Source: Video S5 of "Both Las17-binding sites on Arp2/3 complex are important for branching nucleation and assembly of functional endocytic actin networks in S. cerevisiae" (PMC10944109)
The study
Arp2/3 complex nucleates branched actin filaments when activated by WASP-family proteins such as yeast Las17, whose CA segment binds two sites, one on Arp3 and one across Arp2 and ARPC1. The authors alter each site and test the complexes with purified proteins and in yeast cells.

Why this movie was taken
It is a cell-free bead motility assay. Magnetic beads of 3 µm coated with GST-Las17 (residues 281–633) sit in a mix of actin (10% OregonGreen 488-labelled), capping protein, cofilin, profilin and methylcellulose. Brightness reports actin; widefield, shown in grey. Three separate reactions, left to right: Arp3-CA (N-WASP CA fused to Arp3), Arp2-CA (CA fused to Arp2), and no Arp2/3 complex. Each panel has its own clock, apparently h:min:s: about 5 to 25 min (left), 6 to 30 min (middle), 8 to 45 min (right). The methods give images every 70 s. Scale bar 20 µm.

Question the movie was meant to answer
What happens to actin and to the beads over time in each reaction, and do the three differ?

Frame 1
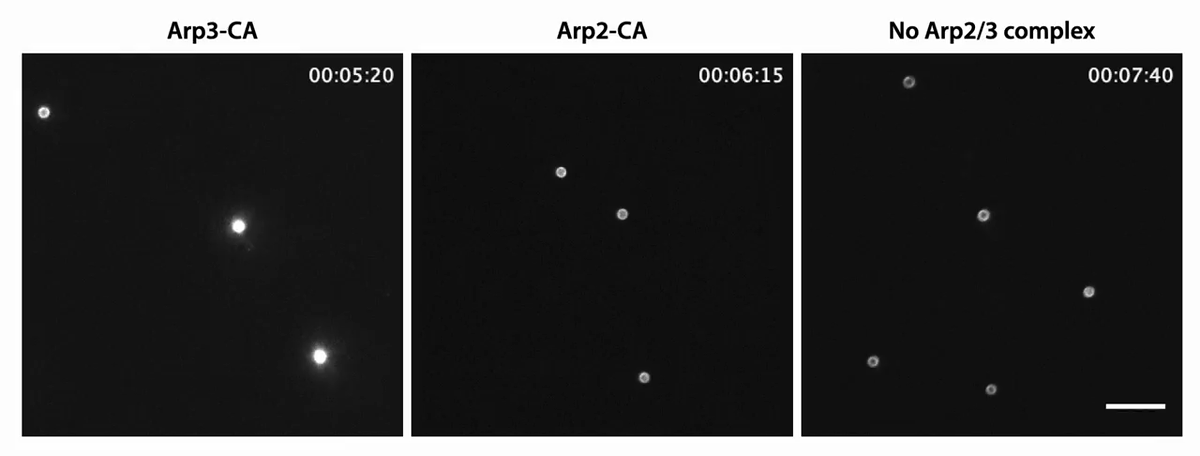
Las17 on these beads stands in for the endocytic membrane, recruiting actin monomers through its actin-binding segments and Arp2/3 complex through CA. Normally, activated Arp2/3 starts branches on existing filaments at the bead surface. Capping protein keeps the branches short, profilin limits spontaneous nucleation and supplies monomers, and cofilin disassembles old filaments. In other bead assays, the resulting shell can build stress, break symmetry and become a comet tail that pushes the bead. Here each fusion tethers a CA to one binding site, which should favour its occupancy and leave bead-bound Las17 mainly the other. The test is whether each complex still builds a network, and whether that network moves beads.

No bead has a tail yet. Without Arp2/3, the beads carry only thin actin rims, so Las17 probably holds monomers or short filaments itself; this is the baseline for branched assembly. Arp2-CA beads look much the same. With Arp3-CA, two beads already hold dense actin with a fuzzy fringe, despite the earliest clock, while the third is still a bright ring. Arp3-CA therefore probably supports early nucleation, unevenly between beads, although out-of-focus glare from saturated beads exaggerates the halo and brightness alone cannot prove branching.

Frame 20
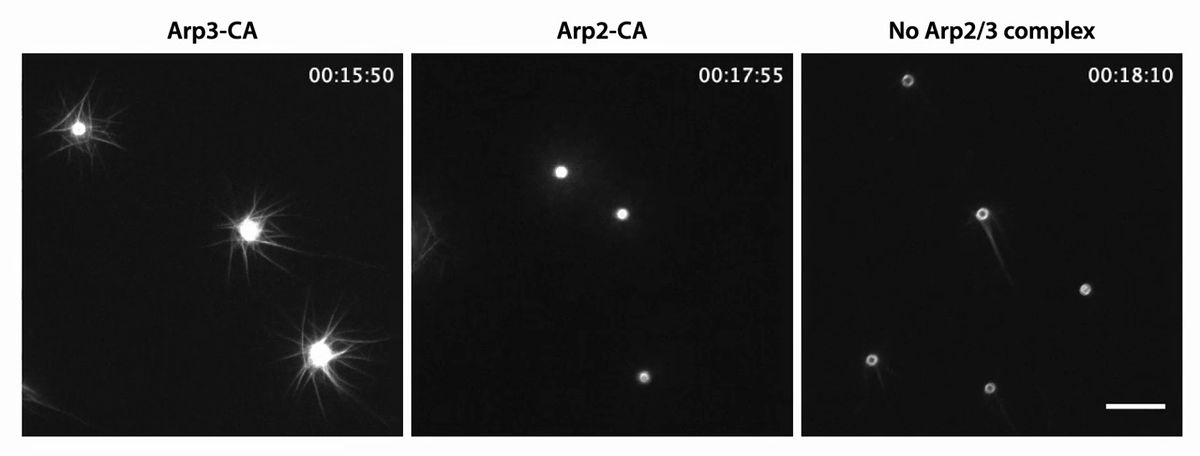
Arp3-CA complex is building far more actin around Las17, but in a star rather than a propulsive tail. Spikes emerge from the two dense beads by 6:30 to 7:40 and faintly from the third by about 9 min, then surround all three. They are probably bundles of long filaments, gathered by methylcellulose, which bundles actin in other work (PMC2443286), and they outgrow the dense core. The upper bead moves fastest, at over 4 µm/min, when no spike is visible, and is already slowing before its spikes appear, so drift is likelier than motility. In the paper's wild-type reactions, beads instead travel at about 1 µm/min behind a comet tail.

Arp2-CA now departs from the control, but slowly and unevenly: two beads gain bright coats and the third lags, all without spikes. Faint haze spreads from the leading bead by about 12 min and from the second by about 16 min, only minutes after each coat brightens, so filaments probably leave or outgrow the surface early. An actin patch at the field edge turns from haze to fibres by 18 min.

Without Arp2/3, one bead grows a thin tail from about 11 min, and at least two show fainter strands, with no haze. Las17 can nucleate unbranched filaments itself (PMC5026357). That bead hardly moves, so a tail alone proves neither branching nor propulsion.

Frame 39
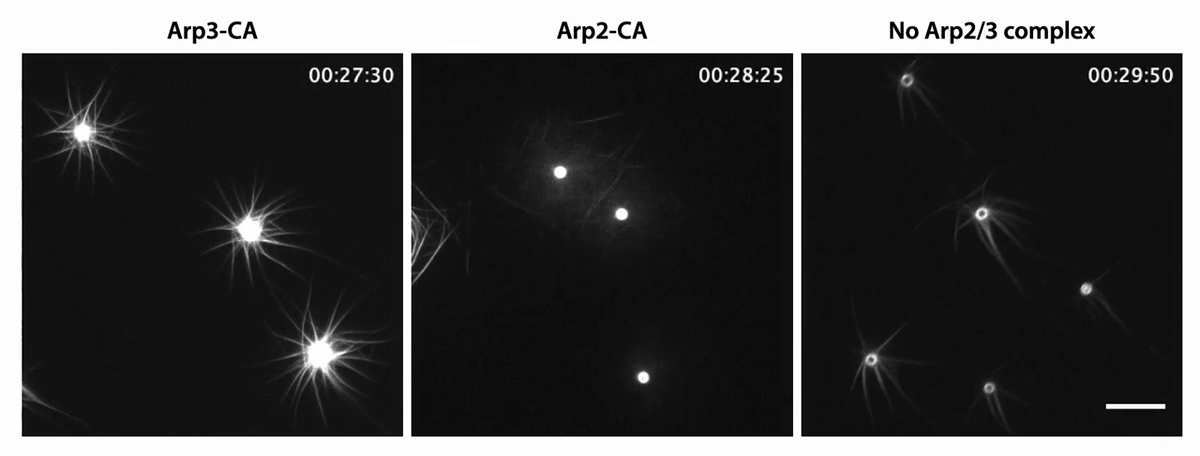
Surface-bound actin and radial bundles now look like separable outputs of Las17. Without Arp2/3, all five beads sprout strands, and the lower-left bead becomes a sparse star, yet their rims stay thin and four of them hollow; the right-hand bead's centre has looked partly filled from the start, probably a focus difference. Spikes therefore need no branching, and those around Arp3-CA may partly come from Las17's own filaments.

Arp3-CA stars fill out. On the upper and middle beads the spikes reaching 15 µm rise from about 4 and 7 to about 15 each, as new bundles occupy the gaps and existing ones brighten. Assembly therefore continues well after the first spikes.

Arp2-CA's lagging bead gains its bright coat by about 21 to 25 min, with faint haze following by about 24 min, but no bead grows the attached strands seen in the control. Haze around the upper two, already present before 18 min, thickens and resolves into loose bundles by 26 to 28 min. Filaments are probably released from these beads or nucleated nearby, then gathered by methylcellulose; the control's lack of such haze argues against purely spontaneous nucleation.

No bead in any reaction shows sustained propulsion.

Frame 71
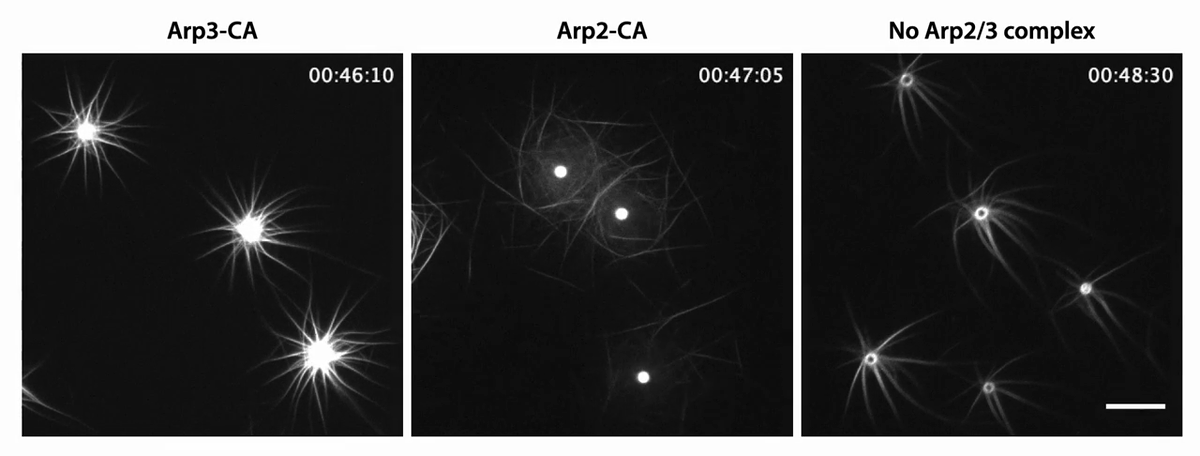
Arp2-CA filaments now build loose cages around the beads instead of stars rooted on them. Around the upper two, haze keeps resolving into curved bundles that mostly run tangentially: within about 6 to 14 µm of each bead under a tenth of the fibre signal points radially by 47 min, against about nine tenths around Arp3-CA beads. The third bead repeats the sequence later: coated and faintly hazy before 28 min, it gains its first short fibres at about 31 to 33 min, a long bundle by about 37 to 40 min, and several more by 47 min. That order favours beads as the filament source, probably through release or weak anchoring, although a few distant bundles could reflect nucleation in solution.

Arp3-CA stars are still growing, but more slowly. The same rooted spikes brighten by roughly a third to a half at 15 µm from the bead, and more of them reach 20 µm. Falling monomer or increasing capping could explain the slowing; saturation hides any further core growth.

The control is also growing: its strands brighten and lengthen, and the right-hand bead goes from essentially one or two strands to several. Las17 therefore sustains slow, anchored filament assembly without Arp2/3, whereas Arp2-CA appears to weaken that anchoring. No bead in any reaction shows propulsion.

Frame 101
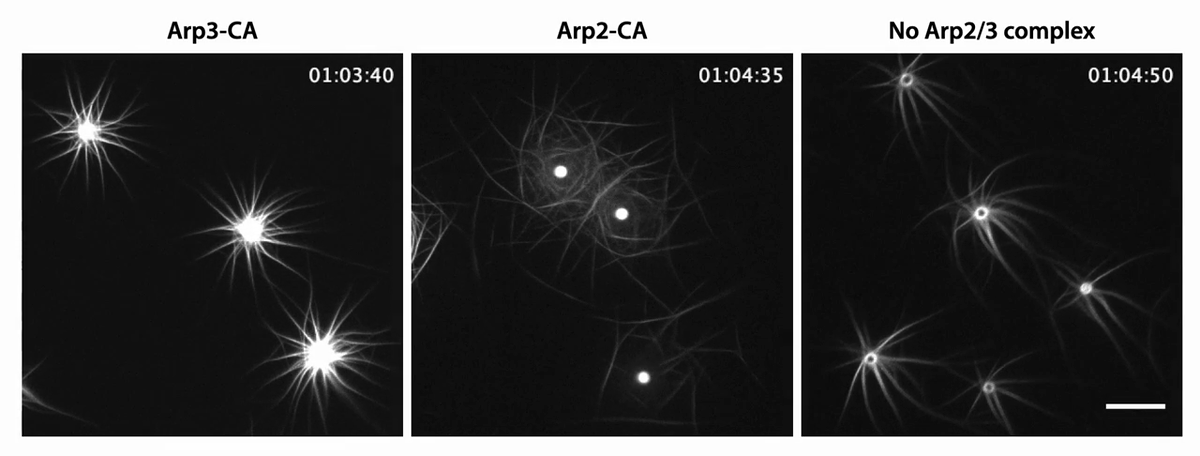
All three reactions are settling into distinct architectures, and Arp2-CA reorganises most visibly. Its third bead now catches up: surrounding haze gives way to curved and crossing bundles, mostly by about 53 min, many skirting the bead rather than rooted on it. The cages around the upper pair sharpen where they meet. This probably reflects crowding-driven bundling of filaments already present more than new assembly.

Arp3-CA stars keep the same spikes at nearly the same length and brightness, so growth has nearly reached a plateau; that does not distinguish monomer depletion from balanced turnover. Control strands gain only modestly in brightness and reach, so growth there is slowing too.

A bright actin coat alone cannot explain Arp2-CA's missing anchored strands, because Arp3-CA combines a dense core with rooted spikes. The beads hold position during this interval, so actin assembly in either fusion reaction is not being converted into propulsion. In the paper's wild-type reactions of this assay, beads move at about 1 µm/min behind comet tails for over an hour, so if the mix was the same, the failure lies with the fusion complexes rather than the conditions.

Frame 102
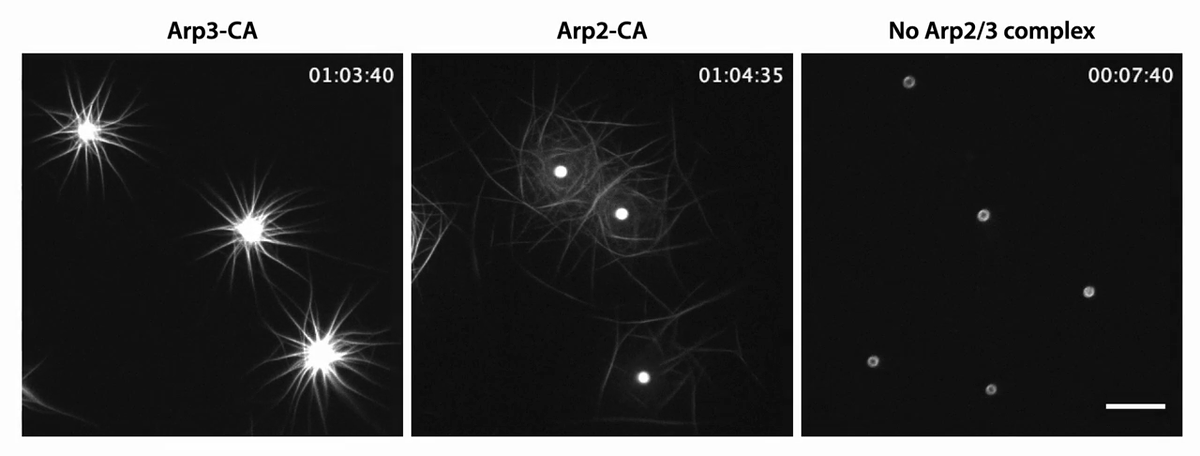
No actin disassembled here: the control panel has looped back to its 7:40 frame while the two fusion panels still show their previous time point, so the apparent loss of strands is playback, not cofilin-driven turnover.

The restart does set the control's beginning beside its end. At 7:40 all five Las17 beads carry only thin actin rims, hollow on four of them. By 1:04:50 each bears several strands, many reaching well over 10 µm, while the brighter rims still leave four centres dark; the right-hand bead looks filled at both times, probably because it sits at a different focus. Las17 therefore probably nucleates or captures unbranched filaments slowly at the surface, without building the dense core seen with Arp3-CA.

Between those times all five beads shift by only about 1 to 1.6 µm, in nearly the same direction whatever their strand arrangement. That suggests stage or fluid drift, and supports the earlier reading that these strands do not propel beads.

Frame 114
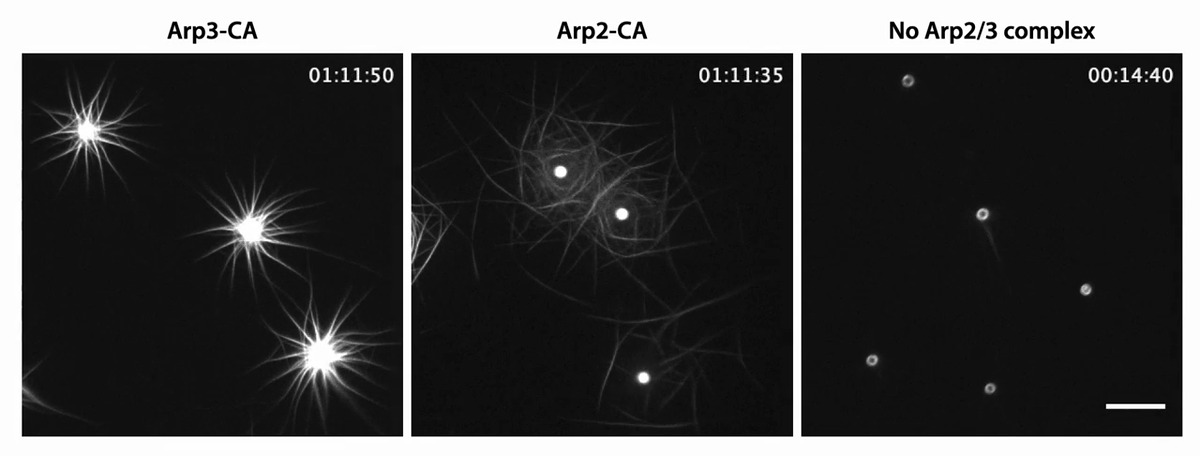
The fusion networks have essentially stabilised. Arp3-CA stars keep the same rooted spikes for eight more minutes, extending the plateau. Arp2-CA bundles become only slightly more distinct, including those around the third bead, which fits slow bundling of existing filaments.

Without Arp2/3, the replay shows again how Las17 beads start making strands. The central bead's strand can be followed for about 8 µm at 11 min and about 15 µm by 12:20, then mainly brightens and swings slightly about its attachment. Such fast apparent growth suggests that long, thin filaments were already present below detection and that methylcellulose gathers them into a flexible bundle, perhaps with continued assembly.

The right-hand bead, still without a strand, drifts the same way and further, so the strand is not propelling its bead.

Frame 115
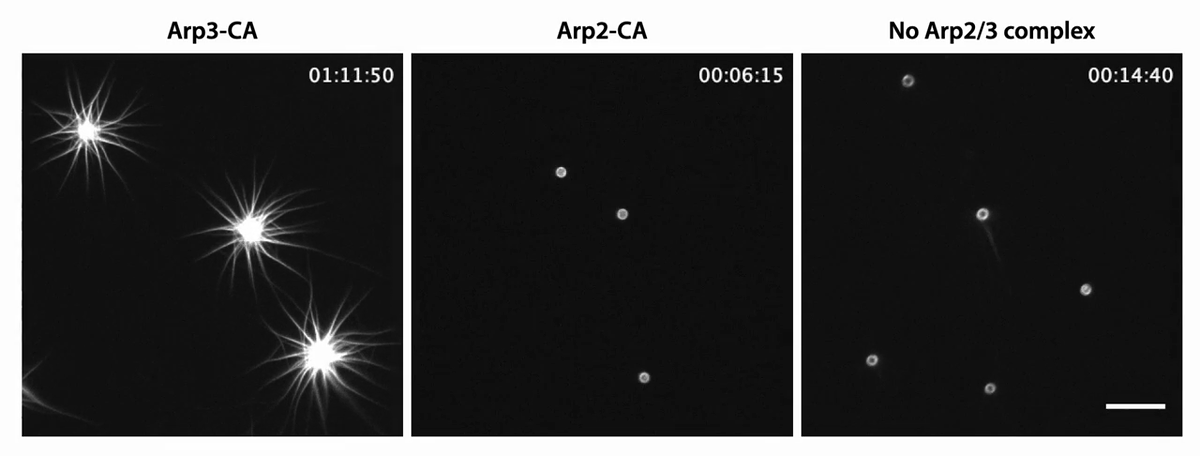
No actin disassembled in this interval. The Arp2-CA panel has replayed from its 6:15 start, while the other two clocks and networks are unchanged.

The reset sets the start and end of the Arp2-CA reaction side by side. At 6:15, Las17 beads carry only thin rims and no bundles are visible around them, so the whole cage seen at 1:11:35 assembled or condensed during the reaction. Over those 65 minutes the three beads shift by less than about half a micrometre, the strongest evidence here that Arp2-CA actin does not propel them.

Their actin-coated outline also widens only slightly, to little over 4 µm around a 3 µm bead, even though it saturates. Actin cannot enter a solid bead, so Arp2-CA probably builds a thin, bright coat, whereas the Arp3-CA core spreads to 10 to 14 µm, though glare and crowded spike bases exaggerate it. Arp2-CA filaments probably accumulate mainly away from the surface, through release or nucleation nearby.

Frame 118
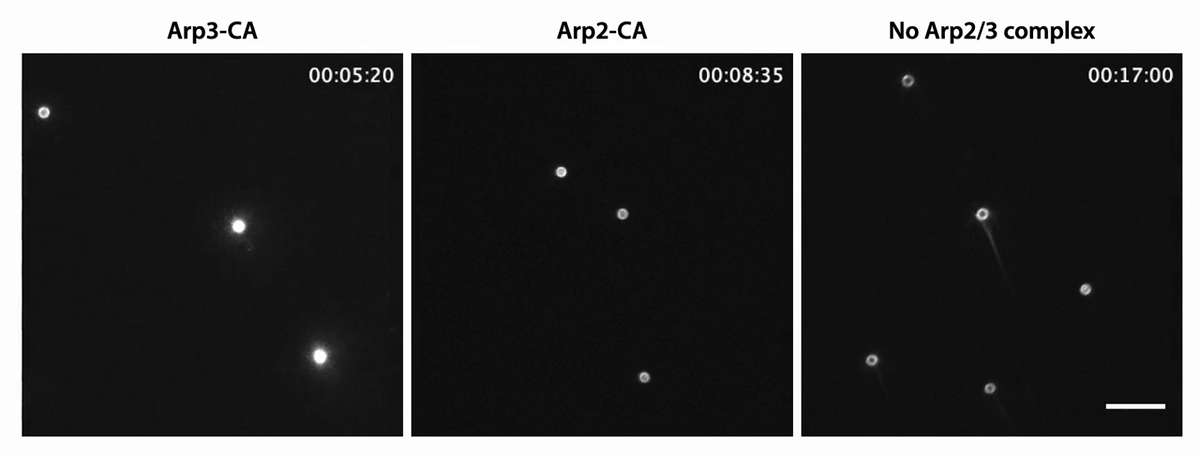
The Arp3-CA panel has now replayed from 5:20, after its stars stayed unchanged to 1:13, so no actin disassembled. Set side by side, its ends show Las17 beads going from a bright ring or compact core with a faint fringe to stars whose spikes mostly reach about 20 µm, a few beyond 30 µm, so nearly all the radial architecture assembled during the reaction.

Between start and end, the upper Arp3-CA bead shifts about 16 µm, the middle about 5 µm and the lower hardly at all. Uniform stage drift cannot explain this, but the bead with least early actin moved furthest, without a tail, so local flow and uneven adhesion to the glass are likelier than propulsion.

By 8:35, one Arp2-CA bead brightens before its neighbours. Without Arp2/3, the central strand brightens and becomes visible farther out by 17:00, through bundling, elongation or both, while its bead stays put.

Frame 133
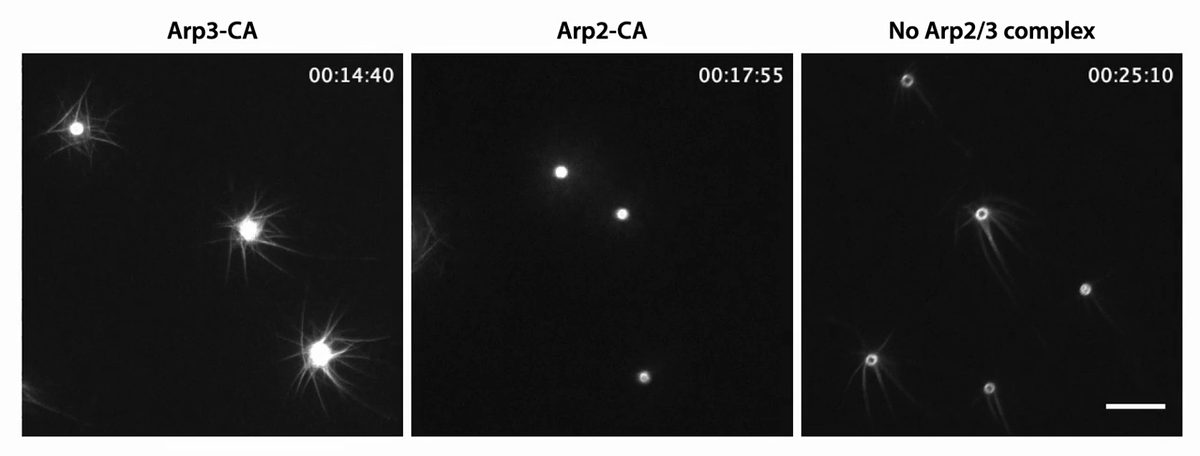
The replay shows that a few leading Arp3-CA spikes extend fast, while most others and the core follow more slowly. On the middle bead, one spike reaches about 15 to 18 µm by 7:40 and about 20 µm by 10 min, and a very thin bundle can be traced to about 45 µm by 14:40, yet only about six spikes reach 15 µm by 13:30. Later bundles fill the remaining sides while the core widens, although glare contributes. Filaments therefore probably elongate or bundle fast at a few sites first, then more accumulate near Las17. The upper bead's spikes are faintly visible by about 9 min, by which time its drift has already slowed severalfold; a decaying flow explains that better than drag from the spikes.

Arp2-CA beads brighten one after another, by about 10 min, then 15 min, with the third only starting, and haze follows each of the first two within about 3 min. The stagger fits autocatalytic branching that waits for initial filaments, though uneven Las17 coating could also explain it.

Without Arp2/3, each bead gains or strengthens strands, including the previously strandless right-hand one. Most trail toward the same side, so flow probably aligns these flexible bundles rather than symmetry breaking, which would choose a direction bead by bead.

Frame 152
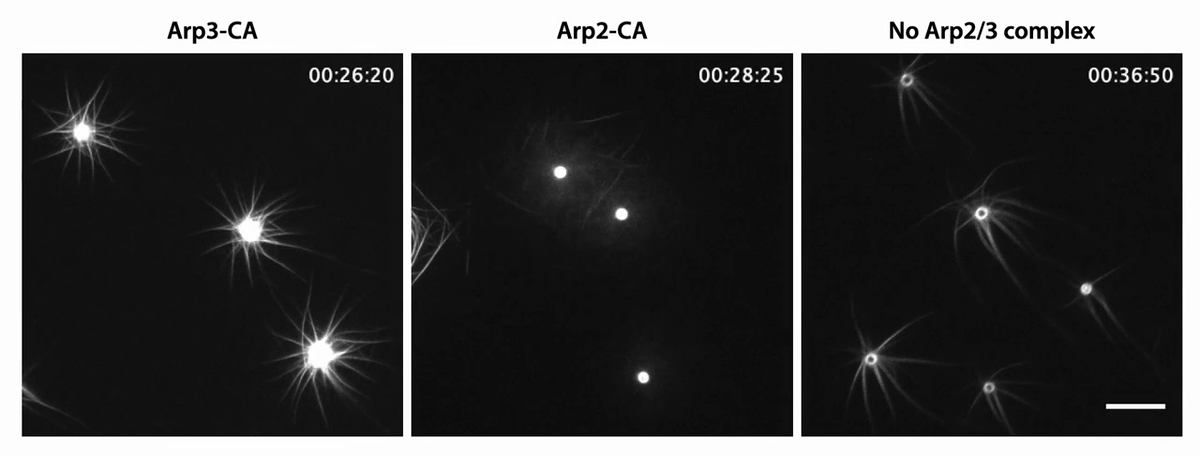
Arp2-CA actin leaves the bead surface soon after the coat forms, then takes longer to bundle. This is the same recording replayed, so it refines the order without adding independent evidence. Haze, already around the leading bead, spreads to 11 to 15 µm from the second bead by about 19 min and spans both before 24 min. It resolves into fibres at 26 to 28 min, roughly 10 to 14 min after it first appeared around each. The third bead's coat brightens by about 21 to 25 min and faint haze is visible beside it by about 24 min. Each haze thus trails its coat by only about 1 to 3 min, so filaments probably detach from, or grow out of, the Las17 surface almost as soon as assembly there takes off; glare may add to the innermost glow but cannot explain its outward spread. The field-edge bundles are well ahead, perhaps around an unseen bead.

Arp3-CA stars reinforce existing spikes and fill gaps. The upper bead catches up as its core widens and its spikes brighten, so the beads differ mainly in timing.

Without Arp2/3, the central and lower-left beads now extend curved strands away from the trailing side. This weakens my flow-alignment reading: flow may bias strands, but Las17 appears able to anchor them around much of the bead.

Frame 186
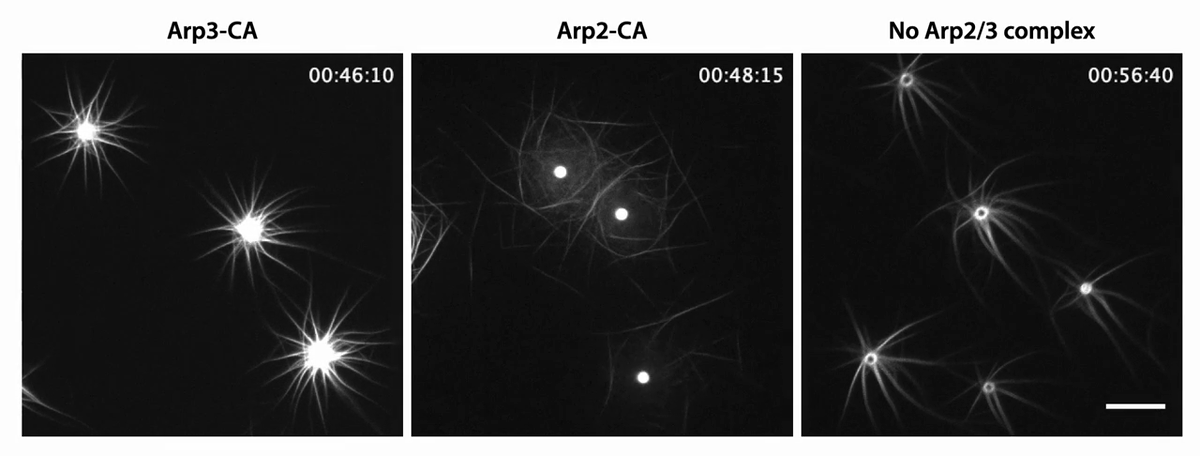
Arp2-CA filaments condense into cages on a schedule that each bead seems to set for itself. Around the upper two, most bundles resolve by about 35 min and then mainly sharpen, with many curving around the outer part of the haze roughly 15 µm from the bead. The third bead, coated and faintly hazy when this interval opens, shows its first short fibres at about 31 to 33 min and an obvious long bundle by about 37 to 40 min. Its haze is then less than half as bright as the haze from which the upper pair's bundles emerged, so filament density alone probably does not set when bundling starts; filament length or time may matter too. The repeated order favours filaments accumulating near each bead over nucleation throughout the solution, although outlying bundles keep that possibility open.

Arp3-CA stars brighten along the same rooted spikes, and more spikes reach 20 µm, so slow assembly or bundling continues without changing the layout.

Without Arp2/3, the right-hand bead adds strands on several sides by about 50 min, further weakening flow alignment as the main explanation. The other four rims stay hollow, consistent with Las17 slowly anchoring unbranched filaments. No bead propels itself.

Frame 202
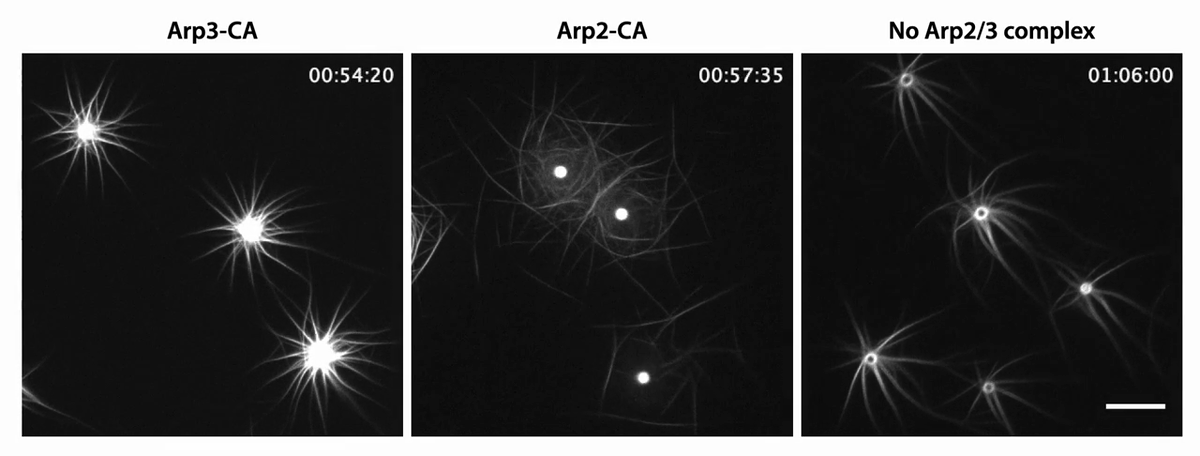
Arp2-CA is the only reaction still visibly reorganising, and its actin is mostly condensing rather than spreading. Around the upper two beads, haze inside the existing cages resolves into finer curved fibres, some circling closer to the bead, while the outer bundles stay in place and sharpen. The third bead gains more bundles, including one passing below it between about 51 and 57 min, yet most still skirt the bead across a dim gap. Crowding by methylcellulose is probably gathering filaments that are already free of Las17, though some continued assembly cannot be excluded.

Arp3-CA stars keep the same rooted spikes and reach. About nine tenths of the fibre signal near those beads stays radial, against roughly a seventh or less near Arp2-CA beads, so the two layouts are not converging. Without Arp2/3, Las17 beads hold the same strands at the same attachment points, with only slight brightening, so anchored growth has nearly stopped. No bead moves appreciably.

